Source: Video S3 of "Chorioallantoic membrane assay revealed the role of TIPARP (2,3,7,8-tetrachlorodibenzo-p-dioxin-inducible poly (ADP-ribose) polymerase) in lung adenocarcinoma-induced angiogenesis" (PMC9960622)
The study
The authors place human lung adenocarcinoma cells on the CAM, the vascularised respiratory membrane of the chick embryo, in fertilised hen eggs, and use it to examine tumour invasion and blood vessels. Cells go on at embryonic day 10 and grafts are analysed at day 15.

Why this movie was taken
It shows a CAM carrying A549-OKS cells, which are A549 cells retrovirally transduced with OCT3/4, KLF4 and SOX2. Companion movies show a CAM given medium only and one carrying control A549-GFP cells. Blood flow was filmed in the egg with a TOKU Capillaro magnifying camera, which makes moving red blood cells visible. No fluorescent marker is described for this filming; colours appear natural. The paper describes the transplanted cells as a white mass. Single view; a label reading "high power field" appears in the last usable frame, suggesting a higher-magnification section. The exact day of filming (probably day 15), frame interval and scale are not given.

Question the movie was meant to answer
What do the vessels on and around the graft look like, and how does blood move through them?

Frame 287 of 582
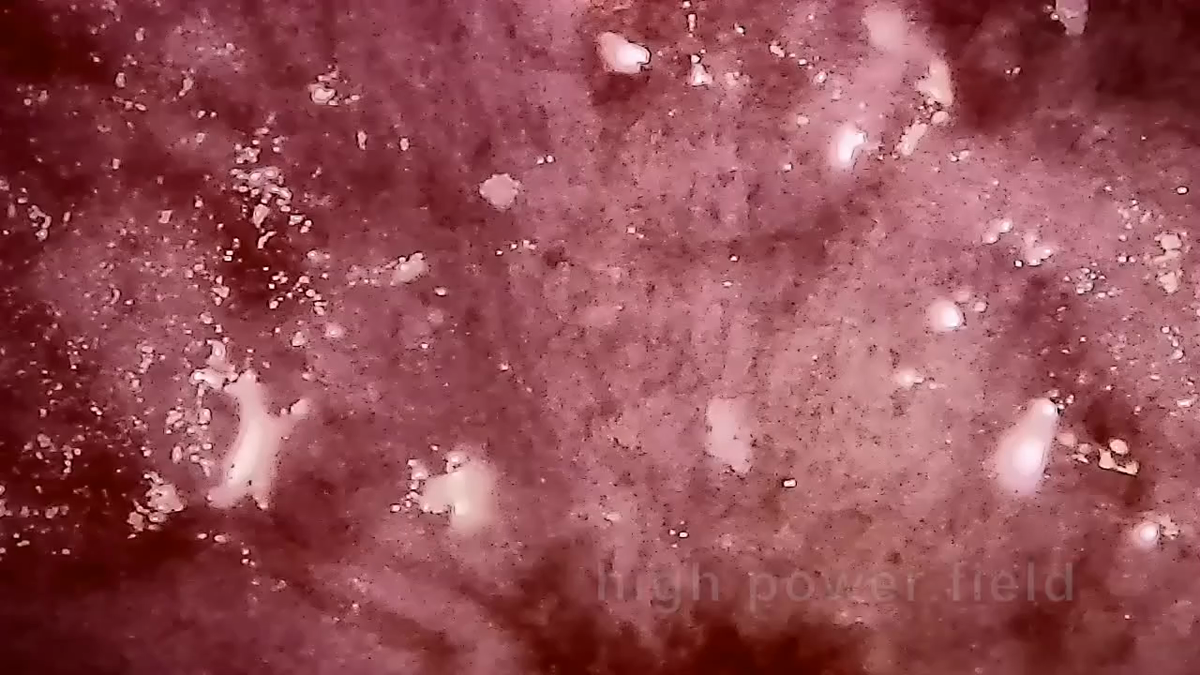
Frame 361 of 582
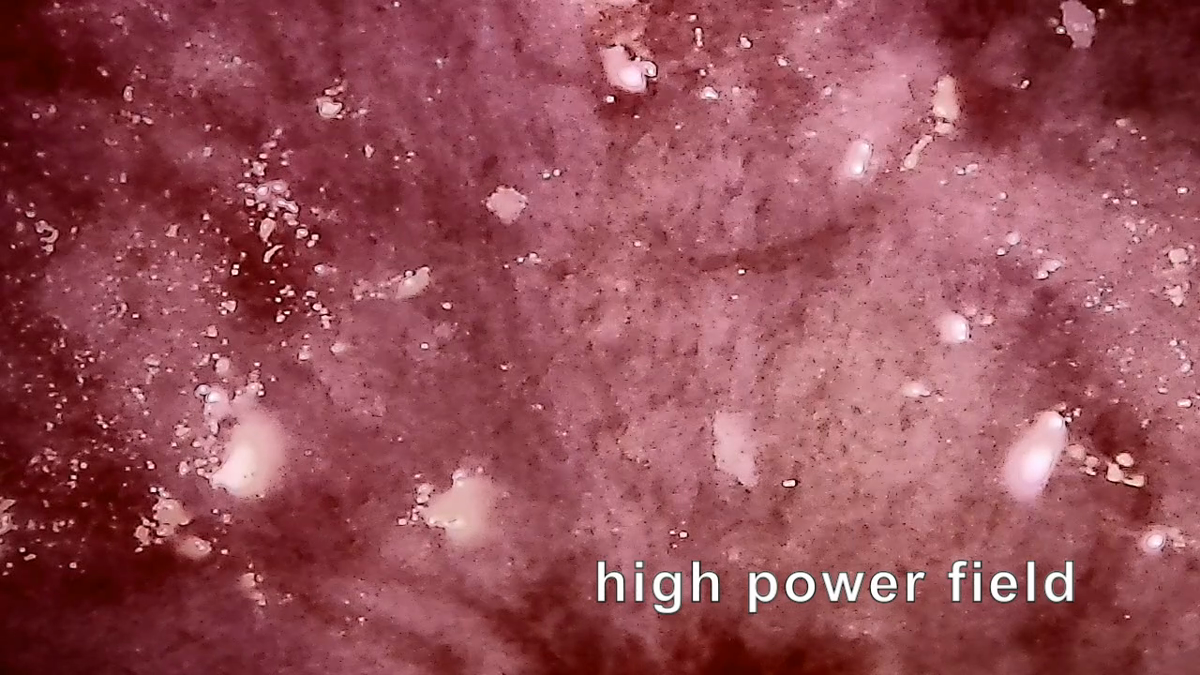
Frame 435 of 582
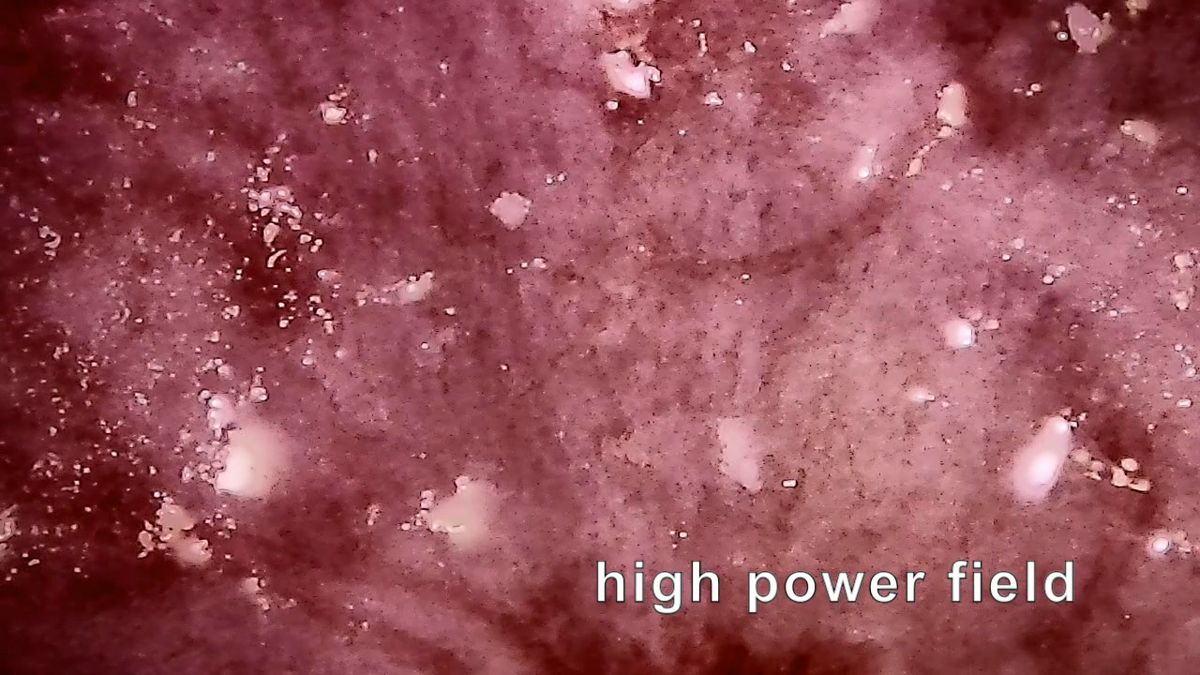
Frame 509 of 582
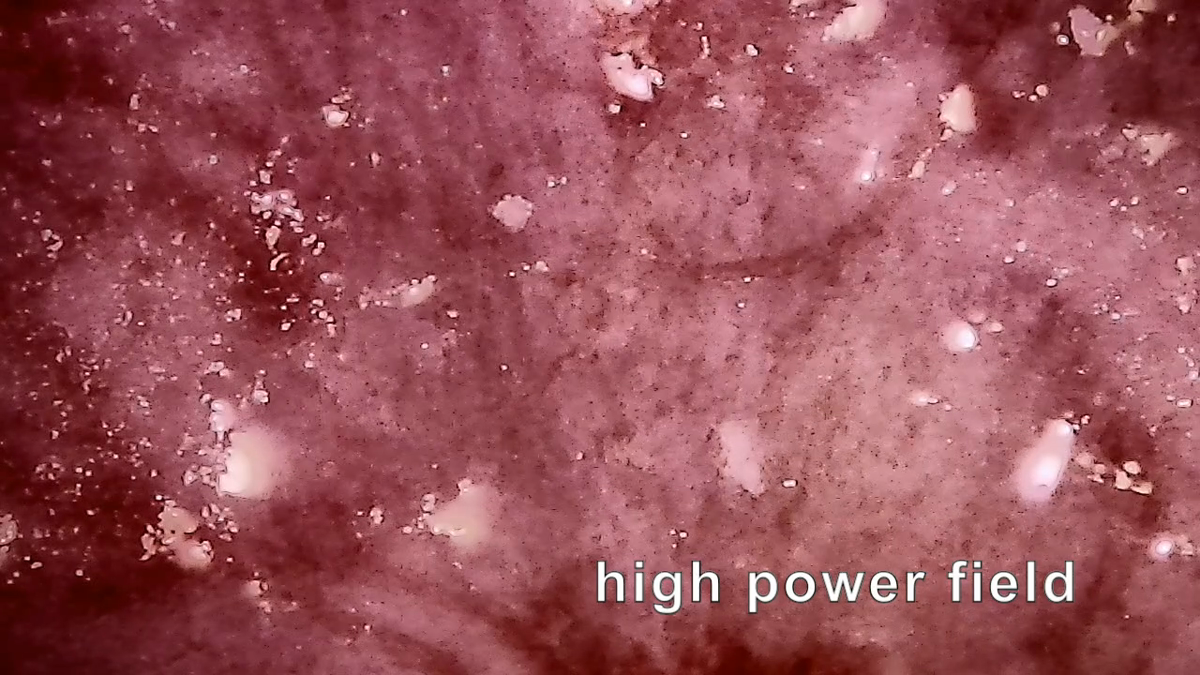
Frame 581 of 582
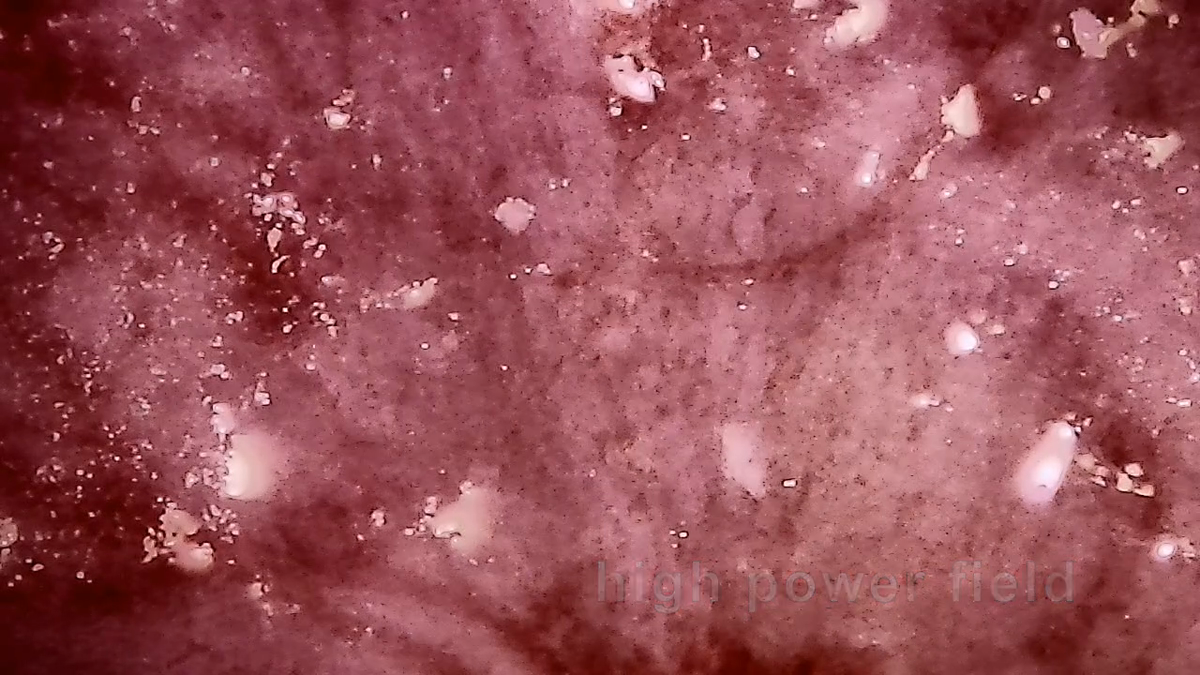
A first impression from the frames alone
Possible direct feeder-to-drain connection: a perfused hairpin loop runs into the graft's collecting curve. By the flow followed in the notes, red cells climb one limb of the hairpin, descend the other and pass on into the collecting curve in constant directions, and other small vessels join the same curve. A normal chorioallantoic exchange bed puts a capillary plexus between artery and vein, so a loop of resolvable calibre without visible capillaries would be a shunt. It would carry blood through the graft with little exchange, so a well-perfused graft could still be poorly oxygenated. That the loop is arterial is inference: it could equally be a winding venule, or two vessels overlapping in depth.

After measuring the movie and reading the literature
A pulsing hairpin microvessel near the graft's drain
In one film of one lung-cancer graft on a chick egg membrane, blood runs steadily up and down a single hairpin-shaped microvessel that reaches the edge of a draining vein, but whether it opens into that vein, or short-circuits the tissue, was not shown.

Three things the shunt reading needs were not shown. I could not follow red cells across the last junction. The feeder's arterial identity is unsettled. Oxygen exchange cannot be tested from this film. What follows concerns one hairpin in one graft.

What is seen: the hairpin is almost invisible on single frames, but a variance map after drift removal shows a continuous perfused line ending at the dark curve. Blood goes up one limb, down the other and through a trough towards the curve, in 5 of 5 time blocks in each segment, well above shuffled controls. Vessels around the curve do not all drain into it; some run against it or away from it and may cross.

Is the feeding side arterial? Cell speed surges rhythmically in 8 of 8 windows of the hairpin's base, apex and limbs, 1 of 6 in the trough and rise, and 0 of 8 in the curve. That argues against a simple winding venule. It is not proof of an arteriole. The feeder passed in 0 of 3 windows, or 1 of 3 with a wider speed range; a small network vessel passed in 3 of 4 and an outward-flowing vessel in 1 of 4. A whole-segment test found a weak opposite-phase surge in the curve. The lower hairpin does not repeat well between film halves. I infer a heartbeat, but registration shifts share the rhythm and weaker similar rhythms occur in other movies.

Is it a shunt? The hairpin is 7-9 px wide, like neighbouring small vessels and against 21-25 px for the curve. A long vessel of capillary width could exchange gas along its length. Poor oxygenation is therefore unsupported, though not disproved.

My best reading, about even odds, is a long capillary-calibre channel upstream of the vein that probably ends in it. Overlap in depth is the main rival.

The source paper already says arterial and venous vessels are connected in this movie; its Figs 1 to 4 show no traced flow. The nearest outside paper I opened describes CAM shunts and their cost in general, and another proposes functional shunting in tumours. New here are only the direction, calibre and pulse along one loop. The other movies cannot test repetition: four were opened, two had flow mapped, and no loops were counted. Low to modest interest.

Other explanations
1. True shunt bypassing exchange: about 7%. For: continuous line with pulsing flow. Against: capillary-like width, long path, no speed advantage over several neighbours. Oxygen untested.

2. Winding venule: about 15%. For: it runs to a collecting curve; the feeder's pulse is inconsistent and a vessel flowing outward can pulse. Against: 8 of 8 upper windows surge and 0 of 8 in the curve.

3. Hairpin and curve overlap in depth without joining: about 22%. For: no cell transit, speed jump from about 5 to 14-18 px, and other vessels that may cross the curve. Against: no separate continuation seen by eye.

4. Flow is an artefact: about 2%. Pulse is partly an artefact: perhaps 15%, overlapping with the others. For: registration shifts carry the same rhythm, and it appears weakly in other movies' brightness. Against: jitter is about 0.6 px against limb surges of 3-10 px, and vessels filmed together differ.

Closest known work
PMC9960622 (source; opened): nearest. Says arterial and venous vessels are connected in this movie. Left as new: direction, calibre and pulse along one hairpin.

PMC6303259 (opened, passages): nearest outside paper. CAM arteries and veins interlace across a capillary lattice; direct A-V connections are called shunts that reduce gas exchange. Same membrane and concept; no tumour and no such hairpin in the passages read.

PMC2682204 (opened, passages): tumour and normal networks; loss of signalling between vessels is proposed to cause functional shunting through short paths and hypoxia. Differs: this hairpin is a long path, and oxygen was not measured.

PMC12893948 (opened, passages): review of lung cancer on CAM; cites the source; no shunt passage returned.

PMC6048163 (search abstract only): classes vessels by red-cell velocity, direction and morphology.

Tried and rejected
Single-frame inspection: hairpin almost invisible. The 0.328 peak is registration jitter. Transit across hairpin-to-curve and X-to-curve: undecided. M to R transit: one isolated peak, r 0.29, undecided. 'Pulse marks an arteriole': rejected as specific, since a small network vessel also passes. 'Rhythm is peculiar to this egg': my earlier wording, withdrawn; it dominates only in S3, but weaker rhythms of 0.125-0.133 appear in S2, S4 and S6, and the a check comparison was dominated by slow drift. 'Surge arrives progressively later downstream': withdrawn as a claim, because lower phases differ between halves. Scripts in checks failed on short paths.

